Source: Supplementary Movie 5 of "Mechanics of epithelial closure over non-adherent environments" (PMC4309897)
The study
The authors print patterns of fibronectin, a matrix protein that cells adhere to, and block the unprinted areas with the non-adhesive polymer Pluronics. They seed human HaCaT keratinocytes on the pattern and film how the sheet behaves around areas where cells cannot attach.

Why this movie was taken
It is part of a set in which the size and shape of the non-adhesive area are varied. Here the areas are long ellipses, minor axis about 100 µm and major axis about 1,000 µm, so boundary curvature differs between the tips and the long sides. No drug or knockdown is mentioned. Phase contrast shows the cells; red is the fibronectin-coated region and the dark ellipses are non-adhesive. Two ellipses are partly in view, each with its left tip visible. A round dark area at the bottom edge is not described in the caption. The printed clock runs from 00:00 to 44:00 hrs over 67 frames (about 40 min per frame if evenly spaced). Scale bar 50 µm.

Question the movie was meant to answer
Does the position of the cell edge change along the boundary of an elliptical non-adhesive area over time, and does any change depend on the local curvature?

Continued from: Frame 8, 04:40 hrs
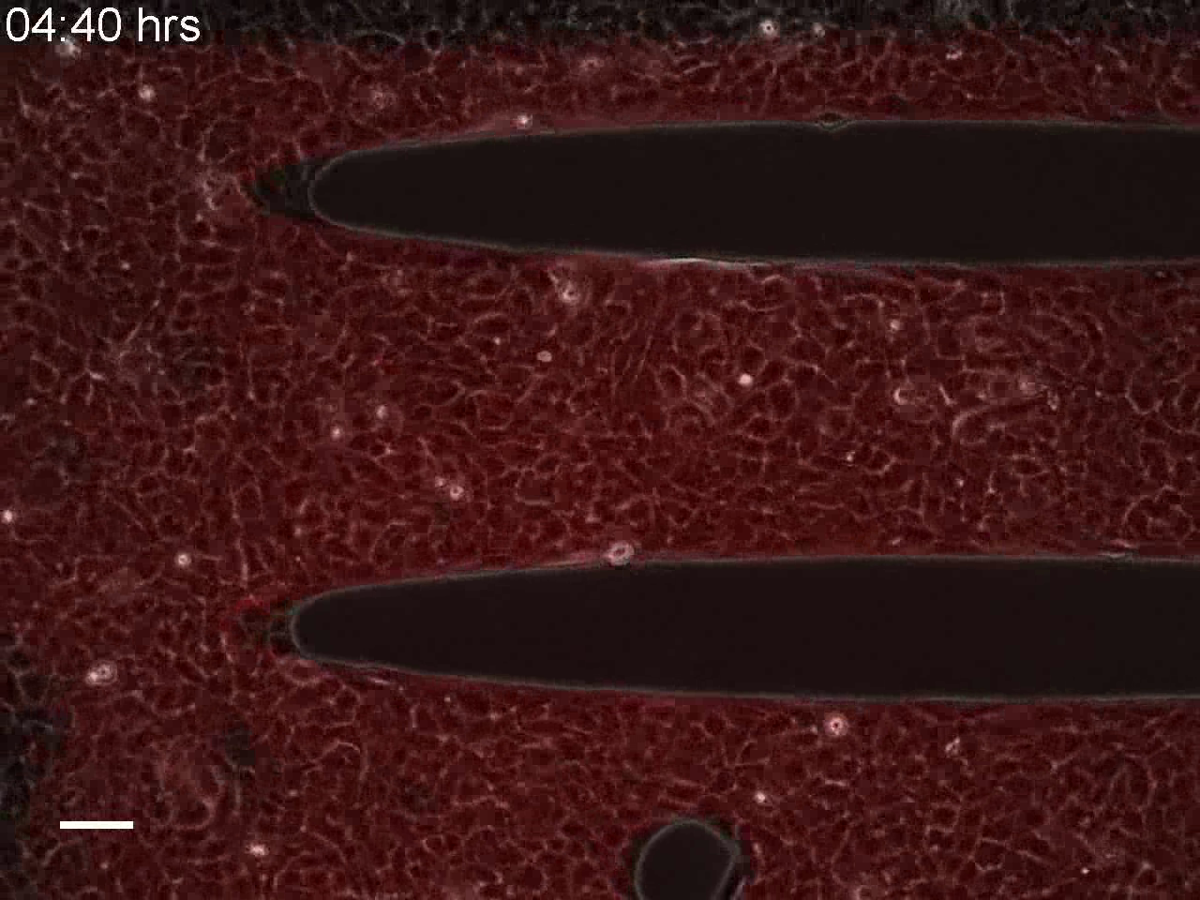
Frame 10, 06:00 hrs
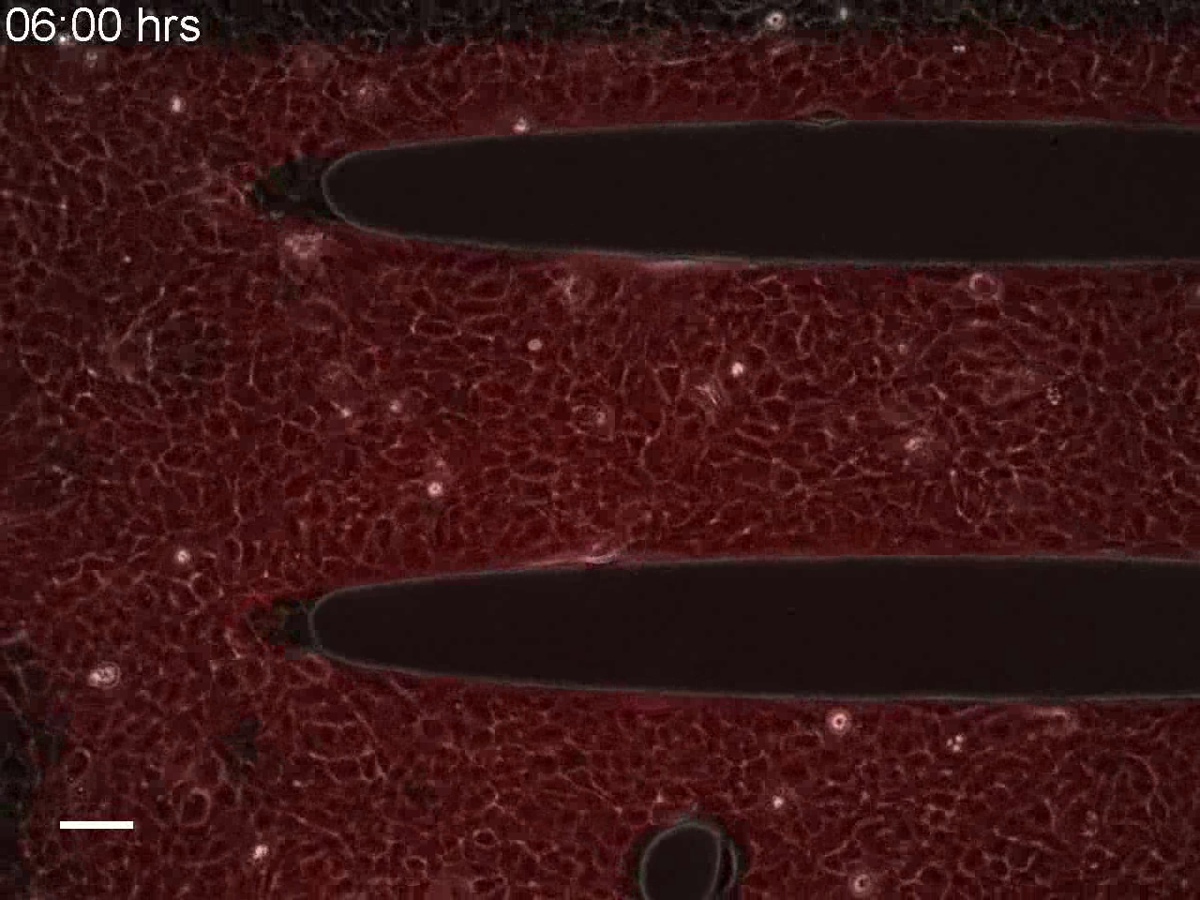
Both sheets of linked edge cells now advance over Pluronics, and the lower tip is catching up: its front gains about 12 µm over 80 minutes at a fairly even pace, against roughly 9 µm at the upper tip, most of that after 05:20. The small round gap narrows too, from about 66 to 54 µm, as the edge along one flank comes away from the fibronectin boundary as a smooth arc. The long sides of the ellipses stay pinned. Movement at both narrow ends and around the curved gap strengthens the case for curvature dependence. The lower tip's lag now looks more like a delay than a lasting difference. The upper front's slower average still fits a pull that weakens as its arc widens, but its pause and restart suggest that neighbour rearrangement or crowding also matters. All three fronts lack visible lamellipodia, consistent with suspended, tension-bearing edges.

The rounded cell on the lower ellipse's upper side elongates, then flattens into the margin, so that cell stayed with the sheet. A newly rounded cell near the upper ellipse's lower side, behind the margin, could be entering mitosis or being extruded; no division is visible.

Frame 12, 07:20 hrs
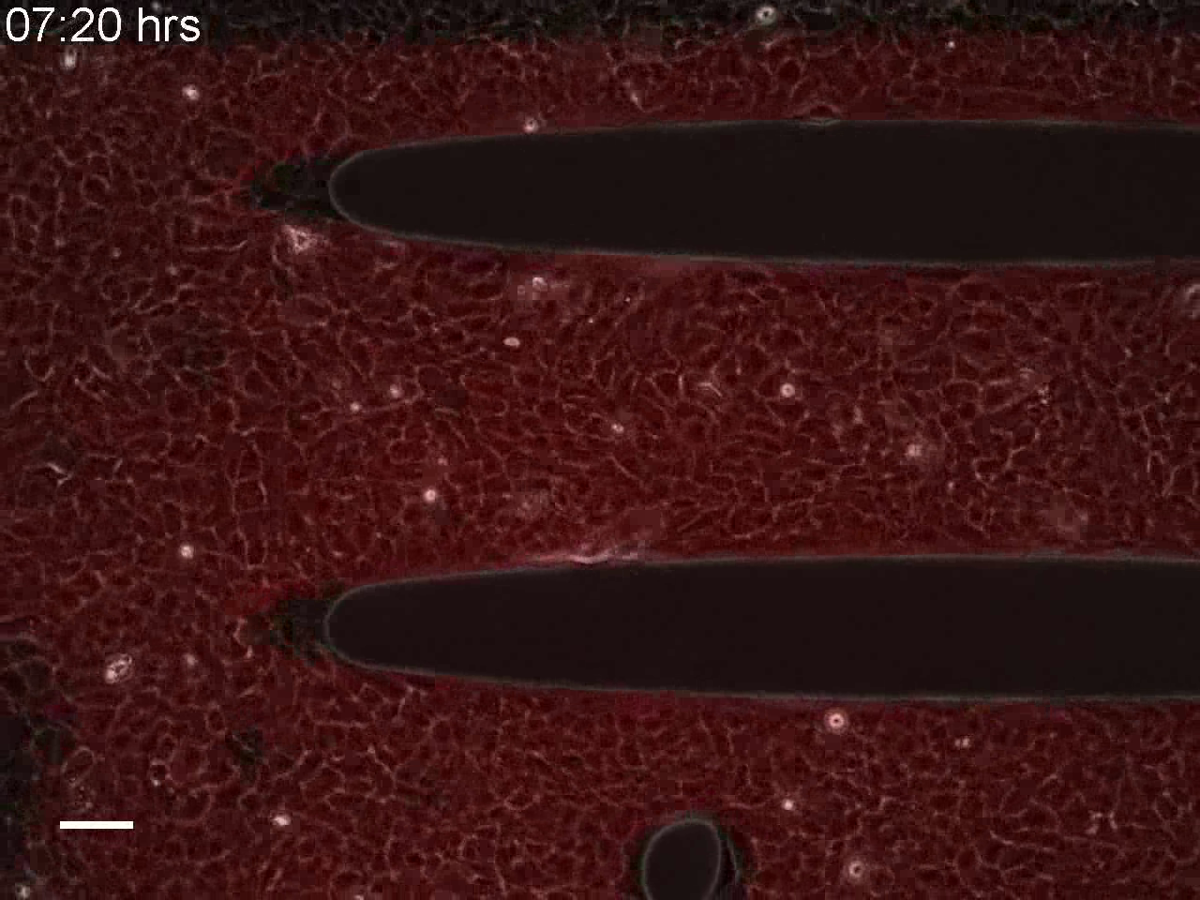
The lower tip has now caught up with the upper one. Its suspended front gains about 10 µm over Pluronics, more of it before 06:40 than after, while the upper front creeps about 5 µm. Both fronts now span a similar width of ellipse as smooth arcs, with roughly 50-55 µm of fibronectin-free stretch filled with cells behind each. Reaching matching positions after different starts suggests that gap geometry helps set how far the sheet goes, with local anchorage or crowding affecting mainly the timing. Slowing at both fronts as the gap widens fits a weakening curvature-driven pull, although growing resistance from stretched suspended cells would slow them too. The nearly straight sides remain pinned.

The rounded cell behind the upper ellipse's lower margin is gone by 06:40. It may have divided and respread, but no daughter pair is visible, so flattening or loss is equally possible. A rounded cell just below the lower ellipse persists throughout, so it is more likely a loosely attached or dying cell than one in a normal mitosis.

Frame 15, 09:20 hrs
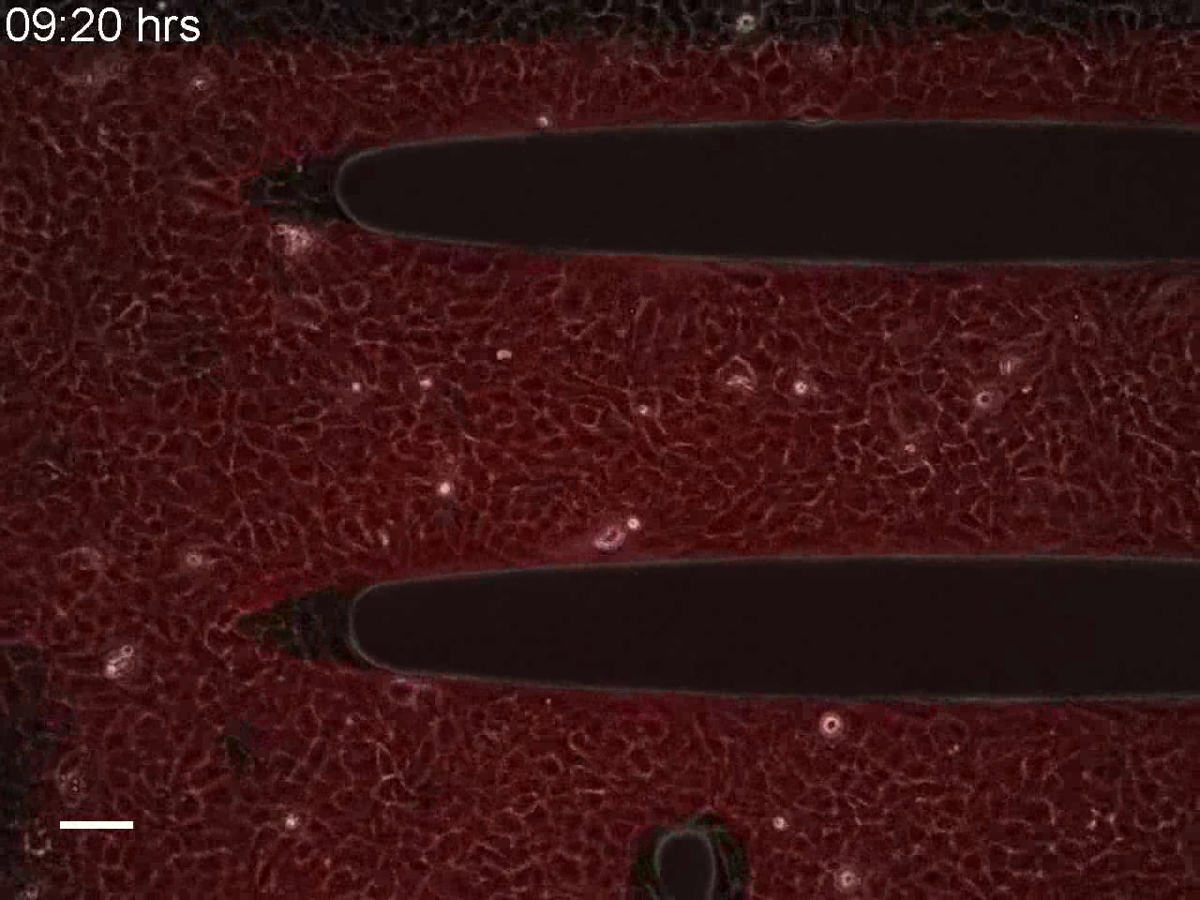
The suspended sheet at the lower tip keeps crossing Pluronics and overtakes the upper one, advancing about 16 µm, mostly after 08:00, while the upper front stays still until 08:40 and then gains about 5 µm. The earlier suggestion that both tips were converging on a geometry-set position now looks wrong. Curvature probably favours where movement occurs, while local tension, anchorage or crowding sets its uneven pace. The long sides remain pinned.

The small round gap keeps closing and gives independent support: its opening contracts further, from roughly 55 to 40 µm wide, leaving a fibronectin-free ring filled with cells that is much broader on one flank. An edge curved all along its length would be drawn inward by a contractile cable, although crowding could push it too. The lopsided ring shows that the edge does not advance equally everywhere even where curvature is similar.

The cell reported as flattened into the lower ellipse's upper margin may not have integrated stably: the stretched pale cell there contracts by 08:00 into a compact refractile cell beside a smaller bright one, then shifts slightly back from the edge. Detachment, extrusion or death is plausible; division is unproven.

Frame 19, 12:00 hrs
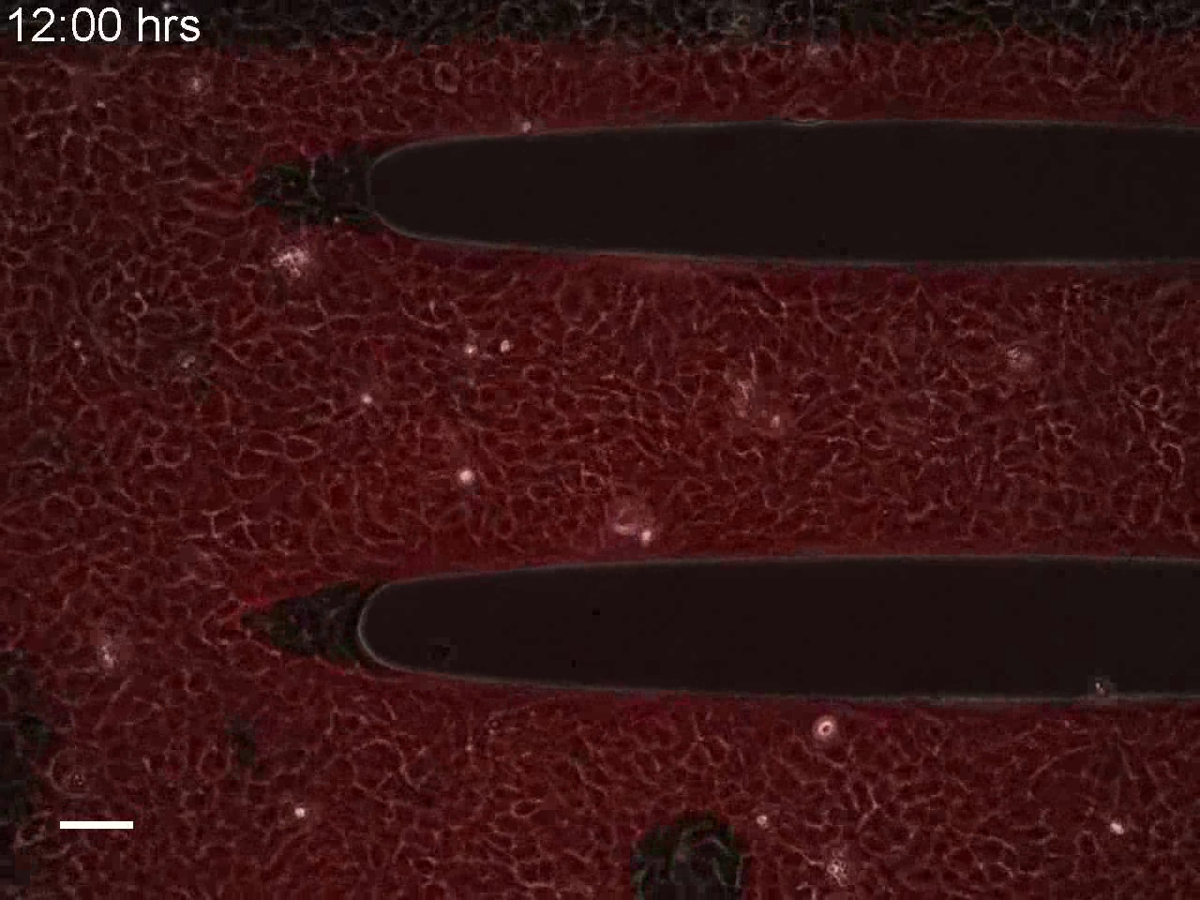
The small round gap closes. By 10:00 its whole remaining opening lies in view, about 32 µm wide, ringed by cells over Pluronics; it is still about 28 µm wide at 10:40, nearly vanishes by 11:20, and cells fill the space by 12:00. Final closure looks faster than the earlier narrowing, as expected if a contractile edge pulls harder as its radius shrinks, though crowding and cells meeting across the gap could also finish it.

At the upper ellipse tip, the suspended sheet resumes a fairly even advance of about 20 µm over Pluronics, while the lower front pauses until about 11:20, gains only some 8 µm in all and is caught up. The fronts thus alternate in pace, so the upper pause was temporary and a widening gap had not stopped it. Local tension or cell supply probably sets the timing. The nearly straight sides stay pinned.

The refractile cell behind the lower ellipse's upper margin turns diffuse, which favours death or extrusion over division, without proving either.

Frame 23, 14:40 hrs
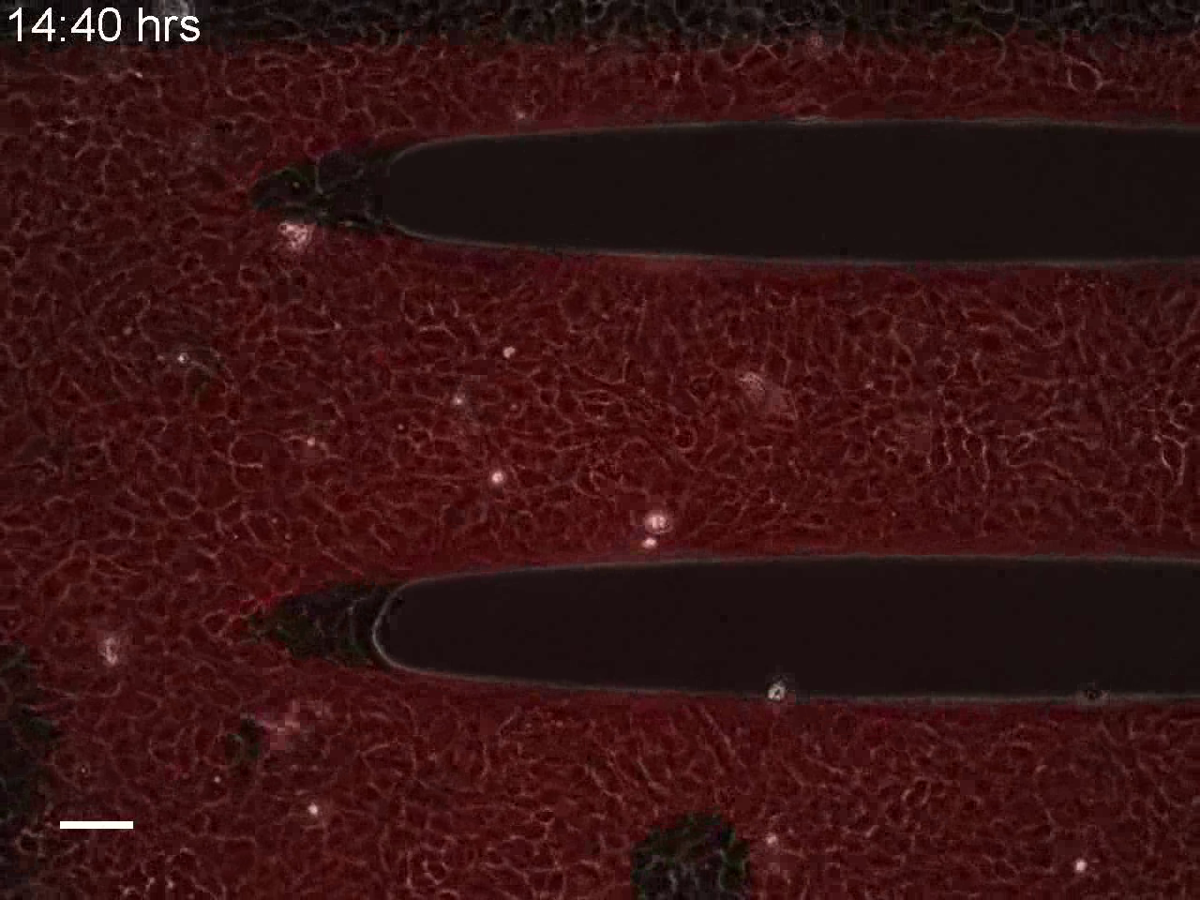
Both suspended sheets keep extending over Pluronics, now at similar rates: the upper front is nearly still until 12:40 and then gains about 12 µm, while the lower creeps about 10 µm more evenly. At roughly 4 µm per hour, both are far slower than the upper tip's early bursts, consistent with a curvature-driven pull weakening as the arcs broaden, or with growing resistance from the suspended cells. In the upper bridge, a prominent cell border behind the front moves only about a third as far as the front, so the cells between are probably stretching or rearranging. The straight sides stay pinned, and the round gap stays filled.

The rounded cell below the lower ellipse reaches the margin by 13:20, then slides along it toward the tip, supporting loose attachment rather than mitosis. The diffuse cell beside the opposite margin becomes compact and refractile again by 14:40, weakening my earlier inference of death or extrusion; repeated partial spreading is equally plausible.

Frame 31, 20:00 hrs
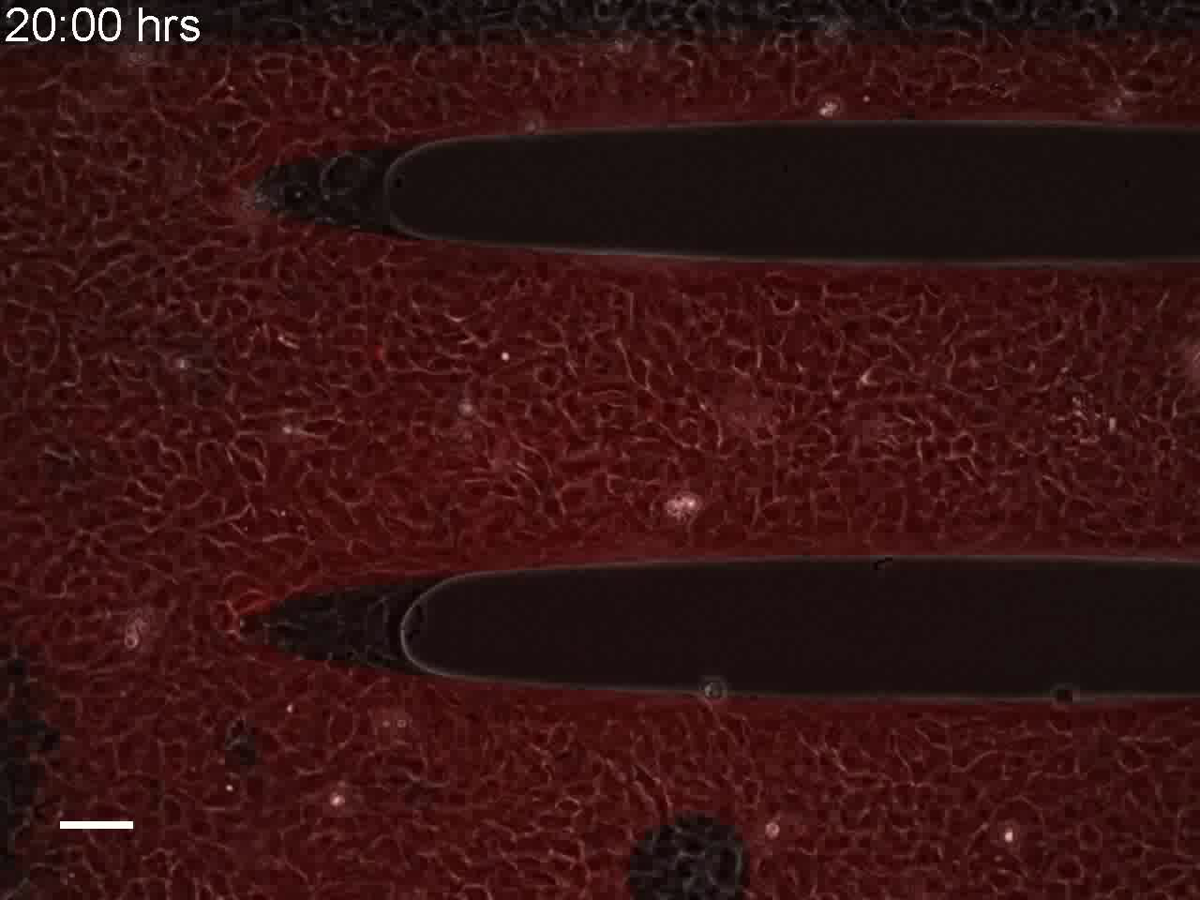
The suspended cells over the two ellipses part company again: the lower front advances about 19 µm over Pluronics, fastest between 15:20 and 17:20 and then in smaller steps, while the upper front stays essentially still. The fronts have similarly broad arcs and span similar widths of ellipse, so curvature alone does not explain the stall. Cell outlines in the upper bridge still change, so its cells are not immobile. Probably inward edge tension there is balanced by resistance from stretched cells and their anchored neighbours, while the lower bridge gains slack or cell supply. The nearly straight sides remain pinned, keeping movement confined to the tips.

The rounded cell on the lower ellipse's lower margin slides another 40 µm or so toward the tip without spreading, and a second behind it moves about 20 µm the same way, suggesting weak attachment and perhaps drag from tipward sheet flow. A rounded cell between the ellipses disappears after 18:00, probably by detachment or flattening.

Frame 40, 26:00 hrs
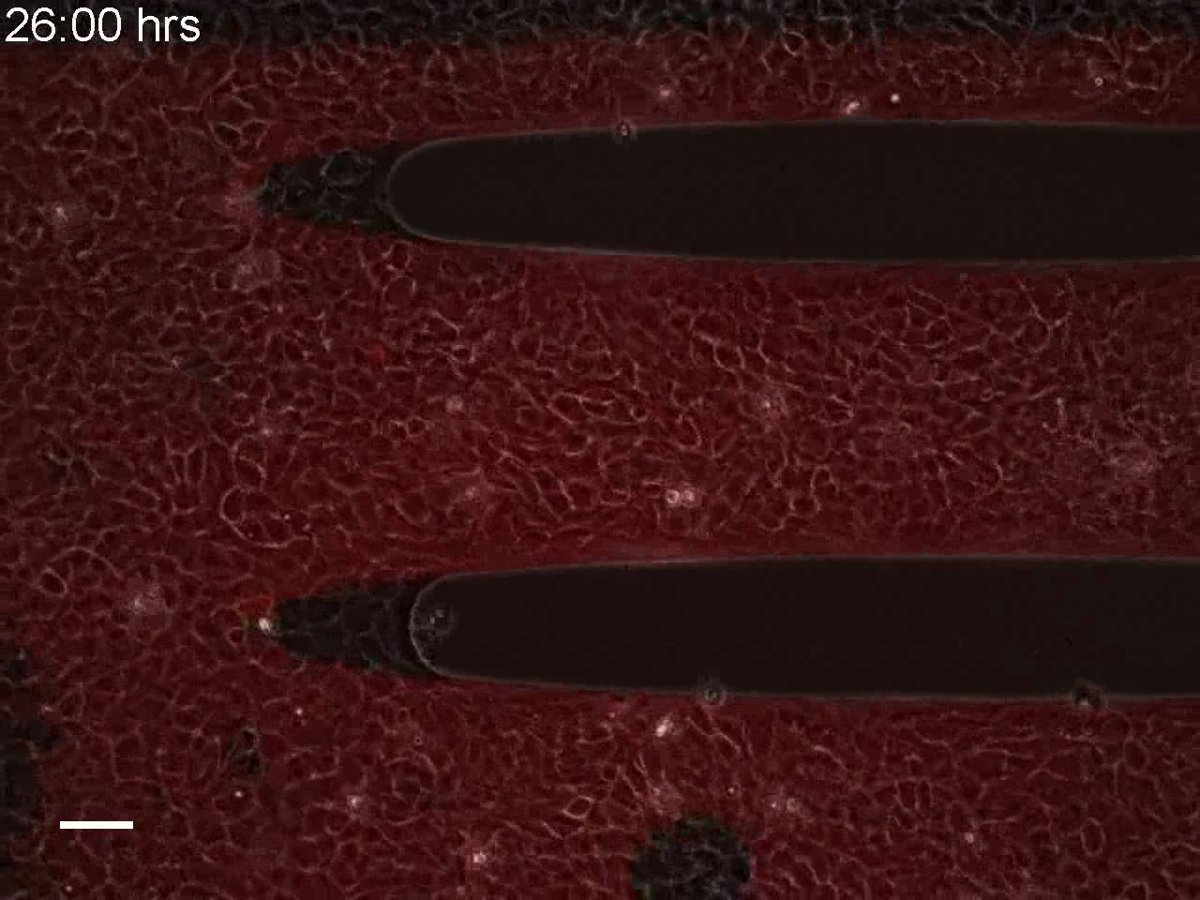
The upper suspended sheet makes an advance it cannot keep: its front gains about 9 µm over Pluronics between 20:00 and 23:20, then recoils to its starting position by 26:00, the first clear retreat in the movie. The lower front only creeps about 6 µm farther, mostly after 22:40. Both arcs stay smooth and unbroken, and cell borders in both bridges still rearrange, so rupture is unlikely. Probably the inward pull of these broad arcs is now close to balance with resistance from stretched cells and anchored neighbours, and a small change on either side moves the front. The long sides stay pinned and the round gap stays filled.

A small refractile cell or clump crosses roughly 400 µm of the lower ellipse between 21:20 and 25:20, then comes to rest against the front. Such fast movement without spreading suggests unattached material carried by the medium, and shows that Pluronics still resists adhesion.

The marginal rounded cells no longer move tipward: one stays put, another shifts about 15 µm away, and one on the upper ellipse travels nearly 60 µm away from its tip. This weakens my suggestion of drag by tipward sheet flow.

